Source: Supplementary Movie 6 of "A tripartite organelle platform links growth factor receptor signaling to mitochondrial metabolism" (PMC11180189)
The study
The authors ask how cells read the concentration of a growth factor. They compare low and high doses of EGF in cultured human epithelial cells, looking at receptor uptake, contacts between organelles, calcium, mitochondrial activity, cortical actin and cell migration.

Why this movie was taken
It belongs to the wound-healing assays. HaCaT cells (immortalised human keratinocytes) were grown around plastic inserts; removing the inserts leaves a cell-free gap of nominally 0.9 mm. Cells were then kept in serum-starved medium. Three panels side by side, labelled in the frames: -EGF (left, unstimulated), low EGF (middle, 1 ng/ml), high EGF (right, 100 ng/ml). EGF stayed in the medium throughout. Greyscale images without a fluorescent marker, 10x objective, inverted microscope at 37 °C and 5% CO2. One frame every 5 min for 30 h; no clock is printed. A scale bar is drawn at lower right, but its length is not stated.

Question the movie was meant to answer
How do the cells at the wound edges and the width of the gap behave over time in each condition, and does EGF dose make a difference?

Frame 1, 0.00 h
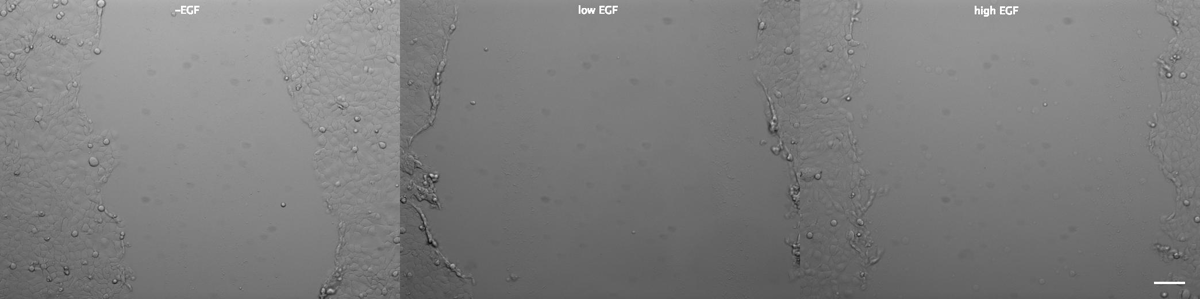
Each panel shows two sheets of HaCaT keratinocytes facing each other across bare substrate. Cells in these sheets are held together by cadherin junctions and to the dish by integrins. A free edge normally lets border cells polarise, push out actin-driven lamellipodia and pull on the cells behind, so the sheet advances as a group. EGF receptor signalling through ERK, PI3K and Rac, along with calcium, promotes this by driving protrusion and adhesion turnover. In other work, low EGF favours clathrin-mediated uptake and sustained signalling, while high doses also engage non-clathrin uptake, which sends more receptor for degradation. The experiment asks whether dose changes migration in serum-starved cells, where proliferation should contribute less.

The sheets are still at the start, with no cells bridging any gap. In the high-EGF close-up, the cells behind the edge are flat and tightly packed, and the border is ragged, with a few small cells jutting out but no broad lamellipodia resolved. The low-EGF borders are thick and ridged, probably sheet that peeled or rolled back when the insert came off. Scattered round, refractile cells are probably loosely attached, dying or mitotic. The gaps start unequal, narrowest without EGF and widest at low EGF, so the distance each edge advances will be a fairer comparison than closure alone.

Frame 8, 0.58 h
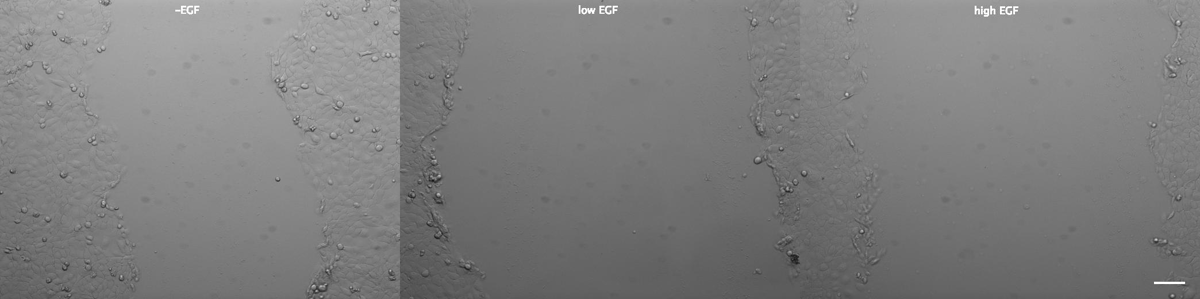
The border cells have begun to spread onto the substrate, even without EGF. In the unstimulated near sheet, cells at the edge move forward while those several rows back barely shift, so that front is stretching and flattening. The facing far sheet behaves differently: cells two or more scale-bar lengths behind its edge move toward the gap at about half the edge's pace or faster, so much of that sheet slides as it stretches. This probably reflects release from contact on one side plus residual or self-made EGFR ligands, which keratinocytes are known to secrete.

At low EGF, the thick borders loosen into flatter sheet with scattered round cells. This is probably folded sheet re-adhering, so its early gain should not be credited to EGF. The high-EGF edges have hardly advanced, less than either of the others, so EGF gives no early benefit here.

Without EGF, several round cells behind the edges pinch into pairs, and some of these flatten within minutes, confirming that some round cells are mitotic. They were probably committed to division before starvation. Beaded clusters near the border look more like blebbing, dying cells.

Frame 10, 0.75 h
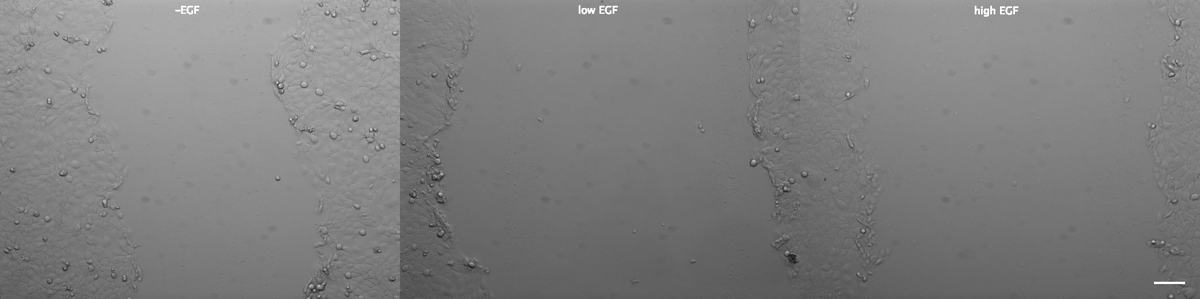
The border cells keep spreading slowly, and over ten minutes no front clearly pulls ahead. Keratinocyte sheets in other work typically advance some tens of micrometres an hour, so only a few micrometres would be expected here. At high EGF, a few spindle-shaped cells low on the near border lean slightly further onto bare substrate, while the rest of that edge holds its ragged outline. EGF receptor activation and ERK signalling usually peak within minutes, so the lag probably reflects the slower work of building new adhesions and polarising cells that are still tied to neighbours.

A pale, elongated shape that appears just ahead of this border and is gone five minutes later is probably drifting material, not a protrusion. Small round bodies in the low-EGF gap also change position between frames, consistent with detached cells or fragments floating above the dish. They are not migrating cells and should not count toward closure. The thick, clustered low-EGF borders have only partly flattened, so that sheet is still recovering. There is still no dose effect to read.

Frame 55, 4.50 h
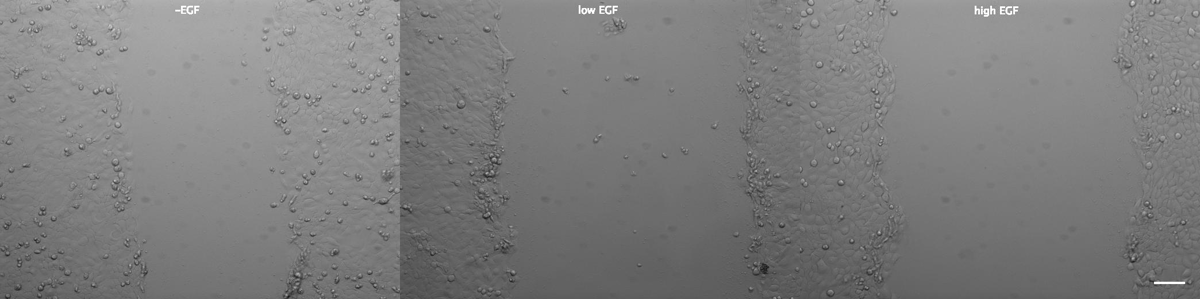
The sheets have moved from local spreading to a broader advance in all three conditions, and the difference now lies in who keeps going. Without EGF, cells fill indentations and the lower far border moves in clearly, while the upper far border hardly moves; this advance has almost stopped since about 3 h. At low EGF, the indented near border advances most and straightens, carrying its clumps of round cells with it, and cells several rows back lie elongated toward the gap. Front cells are probably pulling on junction-linked followers. This border too is fastest before about 3 h and then slows, so much of the gain is probably peeled sheet re-spreading.

At high EGF, both borders gain pace instead, and since 3 h that gap narrows at least twice as fast as either of the others. A thin, smooth-edged apron of flattened cells now leads the round ones in broad scallops, consistent with Rac-driven lamellipodia. Total closure since the start is still no greater than without EGF, so the emerging benefit of the high dose is persistence, not an early lead.

A small clump of cells settles in the low-EGF gap at about 3.2 h; it landed there and did not migrate from a border. Round cells become more numerous over the sheets in every condition. A few pair, as in division, but one lumpy, blebbing cluster without EGF suggests death, perhaps because starvation withdraws survival signals.

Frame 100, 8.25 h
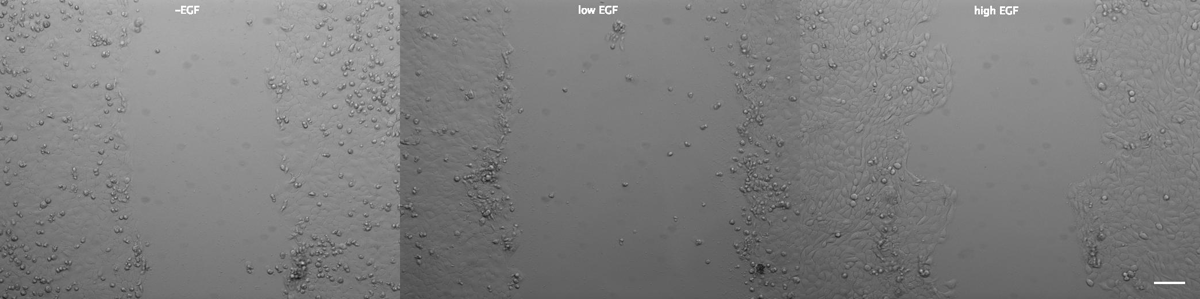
At high EGF the keratinocytes have broken into rapid collective migration, and the dose effect is now clear. Both borders advance steadily and bulge into broad lobes, the near one leaving behind the line of round cells that marked its former edge. Cells well behind these fronts look flatter and more spread, so followers are probably moving and stretching too. Lobes suggest that some border groups protrude and pull harder than others. Strong EGFR activation, perhaps with the calcium and mitochondrial responses studied here, could drive this cortical actin remodelling, but the movie shows only movement.

The low-EGF borders barely progress, closer to the nearly stalled unstimulated ones, so their earlier advance was probably mostly re-spreading rather than a sustained EGF response.

Without EGF, round cells crowd the far sheet, then largely clear from its middle by 8.25 h and gather near the lower clump. Many are therefore probably loose cells drifting over the sheet, so the earlier rise in their number need not mean local division or death.

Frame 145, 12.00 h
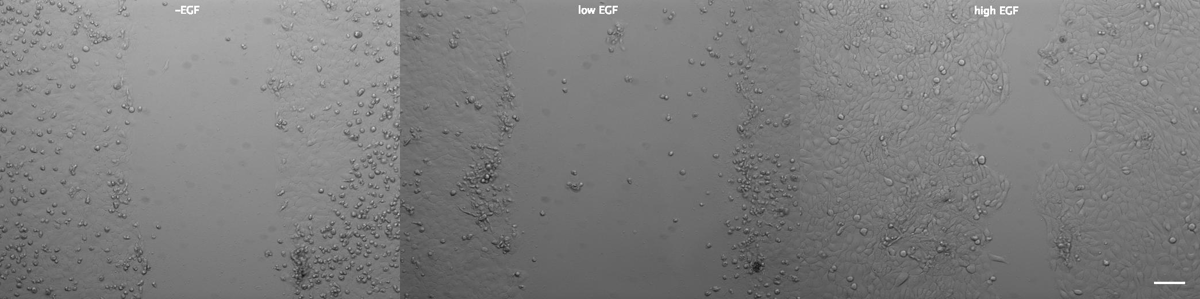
At high EGF the two sheets keep advancing as connected lobes, with only about one scale-bar length of bare substrate left between facing lobes and no contact yet. The near front does more of the work, covering nearly two scale-bar lengths since 8.25 h against about one for the far front, and cells behind the far front are slowing. A narrow tip leads the lower near lobe at about 9.5 to 10 h, then cells beside it catch up and the front broadens. This resembles leader cells pulling followers through cadherin junctions. Recesses also fill, though they lag behind the lobes. Movement and spreading reach deep into the near sheet, not just its border.

The unstimulated and low-EGF borders hardly move, so 1 ng/ml still gives little sustained response here. In other work on starved, confluent HaCaT sheets, 1 ng/ml switched on canonical EGFR signalling and cell-cycle entry without reawakening motility, which needed higher doses (PMC12866692). The same may hold here: receptors may be signalling without reaching a motility threshold.

Without EGF, round cells fan out from the lower clump over the far sheet, while attached border cells stay put and the cobblestone beneath looks intact. This supports passive drift of loose cells, probably dead or dying, rather than local proliferation.

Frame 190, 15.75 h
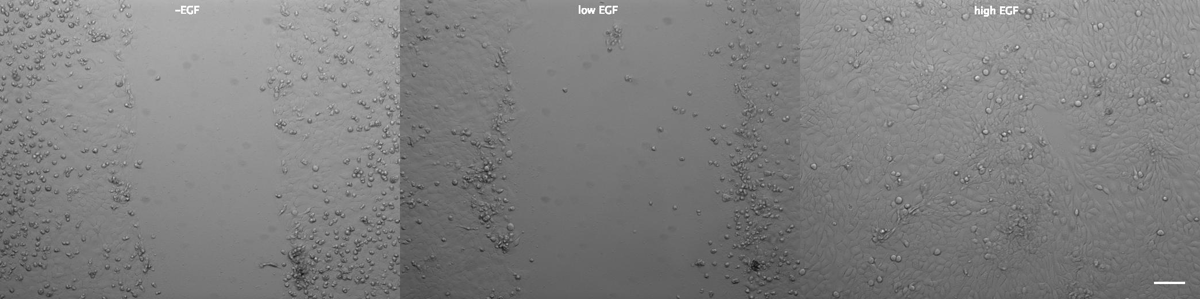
At 100 ng/ml EGF the two sheets have met and nearly sealed the wound, and the near sheet has won the contest. Facing lobes touch at both upper and lower levels at about 13 h, pinching the gap into separate bare pockets. The lower pocket closes by about 15.2 h, and by 15.75 h one smooth patch about a scale-bar length across remains in the middle, the remnant of the largest pocket. Spindle-shaped cells jutting from the near front at 12 to 13.25 h are overtaken and absorbed by the sheet.

Contact does not stop the cells; it changes who leads. The far sheet, which had been moving toward the gap, slows to a halt at about 12 to 13 h and then reverses, so that by 15.75 h most of both sheets and the closing seam travel toward the far side. The near sheet is probably pushing or recruiting its neighbour through new junctions, though a shared polarity signal could do the same. A dense cluster behind the former near front rides along, and a strand of cells lengthens behind it from a knot that stays fixed, suggesting that the moving sheet stretches cells held at an anchored point. A few round pairs may be dividing cells.

The unstimulated and low-EGF borders remain stalled, with only loose cells shifting, so 1 ng/ml still does not sustain closure here.

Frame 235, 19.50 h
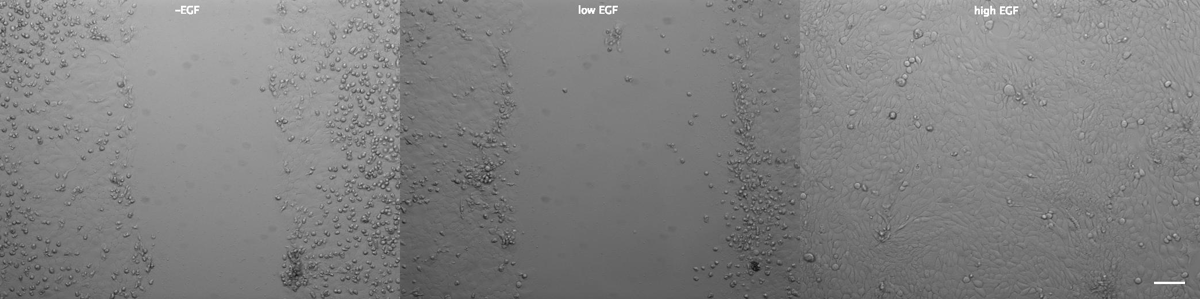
At 100 ng/ml EGF the keratinocytes have sealed the wound but not stopped moving. The smooth patch is gone by about 17 h, leaving one continuous sheet, and most of the field now flows toward the far side at about 0.6 to 0.7 scale-bar lengths an hour. The former far sheet is carried outward, away from the wound it had been closing. The dense cluster from the near sheet glides with this stream, by more than two and a half scale-bar lengths toward the far side and nearly two downward, to the lower limit of the field. The knot with its stretched strand stays nearly fixed, so neighbouring regions must shear past each other. Elongated cells below line up in curved streams, as in monolayers that flow while confluent. Persistent EGF probably keeps protrusion and adhesion turnover high; in other work EGF alone set starved, unwounded HaCaT sheets moving collectively (PMC6131553), so this flow need not depend on a free edge.

The unstimulated and low-EGF borders still hold their positions, so late migration has not rescued either condition. Without EGF, round cells thin out over the far sheet until about 17 h, then crowd back from its lower outer side, while the flat cells beneath stay in place. This reversal again favours drifting loose cells over local division.

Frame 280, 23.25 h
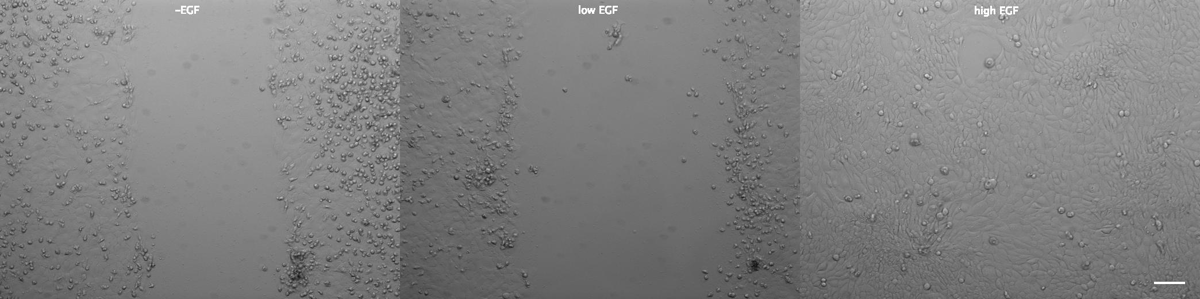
At 100 ng/ml EGF the healed keratinocyte sheet keeps flowing, so closing the wound has not switched motility off. The dense cluster is carried out of view past the lower limit of the field by about 20.75 h, so its disappearance says nothing about whether it spread or came apart. The knot, fixed until about 19.5 h, now gives way and moves more than one scale-bar length toward the far side, so its anchorage has yielded to the surrounding flow.

The motion also strains the layer. At about 22.4 h a smooth, rounded opening appears between cells in the upper part of the sheet and widens to just over one scale-bar length by 23.25 h, with curved, flattened cells lining its rim and round bodies lying over it. It is probably a tear where neighbouring streams pull apart, though a fluid-lifted dome or one very thin cell could look similar. Elsewhere the cells remain a continuous layer, so they are probably exchanging neighbours without losing cohesion.

The unstimulated and low-EGF borders still do not advance. Without EGF, round cells over the far sheet thin out until about 21.33 h, then crowd back by 22.67 h, far too fast for division. Small groups at the border keep their places while these cells shift, separating attached cells from a drifting loose population. The flat cells beneath stay intact, so these starved sheets look stalled, not disintegrating.

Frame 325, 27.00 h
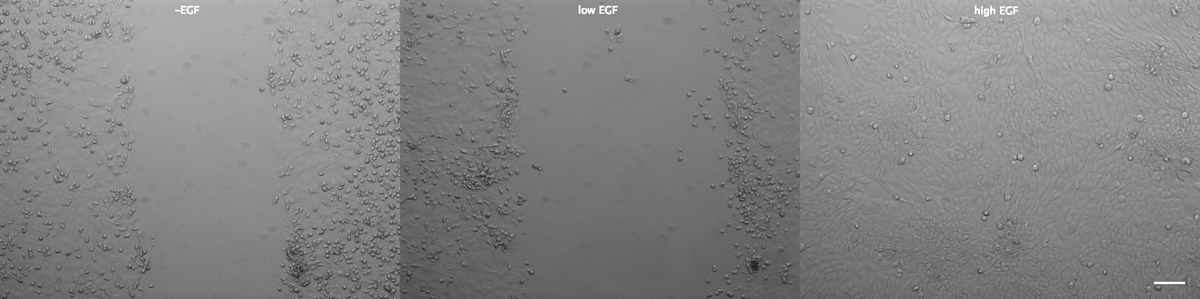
At 100 ng/ml EGF the healed keratinocyte sheet keeps flowing as a confluent layer about 10 h after the last pocket closed. The former knot travels steadily toward the far side, by about two and a half scale-bar lengths, close to the pace of the cells around it, so it now moves as part of the stream. A looser group in the upper far region moves the same way more slowly. The opening in the upper sheet narrows as cells extend across it and is almost gone by about 25 h, so the layer repairs small breaks while it moves. Cells lie elongated in curved, aligned streams, so neighbours are probably steering each other through junctions and shared traction. Large round bodies over this sheet become scarcer, perhaps by spreading or washing away.

The unstimulated and low-EGF borders do not advance beyond a slight creep. The clump that had settled in the low-EGF gap breaks up at about 25 to 26.4 h into single round cells and fragments, one with a thin tail, so it has not seeded new sheet.

Without EGF, loose round cells clear from the border side of the far sheet and collect toward its lower outer side, while border groups stay put. The flat cells exposed beneath remain continuous, so lack of motility, not loss of the sheet, keeps this wound open.

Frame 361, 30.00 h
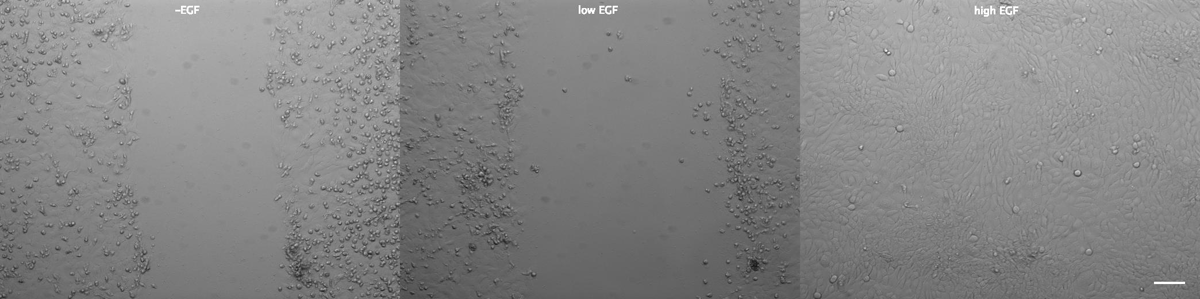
The healed keratinocyte sheet at 100 ng/ml EGF is slowing down. Flow toward the far side drops across the whole field, from about half a scale-bar length an hour at 27 h to less than half that pace in the last hour, and individual cells shuffle in more varied directions. The former knot shifts by less than one scale-bar length and is nearly still at the end, whereas a small cell group in the upper far region still covers roughly one. Crowded, narrow cells in that region give way to broader ones, so packing may be evening out as cells exchange neighbours. Rising junctional restraint, crowding or fading EGFR signalling could each explain the loss of pace. In other work, motility in serum-restimulated HaCaT sheets was also a passing burst, with polarity fading after about 27 h as division began (PMC6131553). Large round cells become few here; some may be dividing, but none can be followed through a division.

The unstimulated and low-EGF borders stay put while loose cells shift, so both wounds end open. In this field, only high EGF sustains closure. The low-EGF sheet's damaged start and wider gap limit the dose comparison, and the movie cannot show whether receptor uptake, calcium or mitochondria cause the difference.

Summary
HaCaT keratinocytes close a gap by extending actin-driven protrusions at the free edge and pulling followers through junctions; EGF receptor signalling normally promotes both. All three sheets started still, and border cells spread within about 0.6 h without EGF and at low EGF, while high-EGF edges lagged. By 4.5 h the gaps had narrowed by about 1.9 scale-bar lengths without EGF, 3.4 at low EGF and 1.9 at high EGF. The low-EGF gain came from a peeled, ridged start, so much of it was probably re-spreading. Both low-EGF and unstimulated borders then nearly stalled through 30 h.

High EGF differed by persisting. Thin aprons led both sheets by 4.5 h and broad lobes by 8.25 h, with cells far behind the fronts also moving. Lobes met at about 13 h, only a small patch was open at 15.75 h, and it was sealed by about 17 h. The far sheet reversed at about 12 to 13 h, after which most of the healed sheet flowed toward the far side; an opening formed at about 22.4 h and had almost gone by 25 h. Flow slowed markedly after 27 h. In the other two conditions, loose round cells gathered and drifted over largely intact flat sheets, so these wounds stayed open because migration stalled, not because the sheet was lost.

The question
The movie answers partly. High EGF clearly drives sustained closure: between 4.5 and 12 h its gap narrows by almost six scale-bar lengths, against about 0.2 without EGF and 0.7 at low EGF. The early advance, to about 3 h, does not separate high EGF from no EGF. Low EGF does not sustain closure here; part of its small later narrowing is loose cells gathering along the far border. Whether 1 ng/ml has a modest effect remains unresolved, because that sheet began damaged with the widest gap (0 h). In other work on starved, confluent HaCaT sheets, motility likewise needed more than 1 ng/ml (PMC12866692). High EGF closed a wider gap than the unstimulated one, so starting width does not explain that difference. This is one field per condition, division was not measured, and the receptor mechanism is not visible.

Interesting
First, after contact the near high-EGF sheet sets the direction: the far sheet stops, reverses and is carried outward, and the merged layer flows for over 12 h before slowing. EGF alone can move unwounded HaCaT sheets (PMC6131553), so the flow may be EGF-driven flocking that the wound merely steers. The reversal is certain, its cause is not. Washing out EGF or blocking its receptor at closure, with velocity and traction mapping, would test this.

Second, loose round cells rise roughly sixfold without EGF and fourfold at low EGF, but at high EGF they peak by about 6 h and fall back to their starting number. EGF may support survival or adhesion. The difference is clear, but death is only a guess, since drift and plating could contribute. Annexin V and caspase reporters, with detached cells counted, would help.

Third, low-EGF borders advance early and then stall. Besides re-spreading, receptor uptake could deplete 1 ng/ml EGF, or its signalling could stay below a motility threshold. Confidence is low, because unstimulated borders also advance and stall. Undamaged edges, replenished low EGF, ligand measurement and a live ERK reporter would separate these explanations.

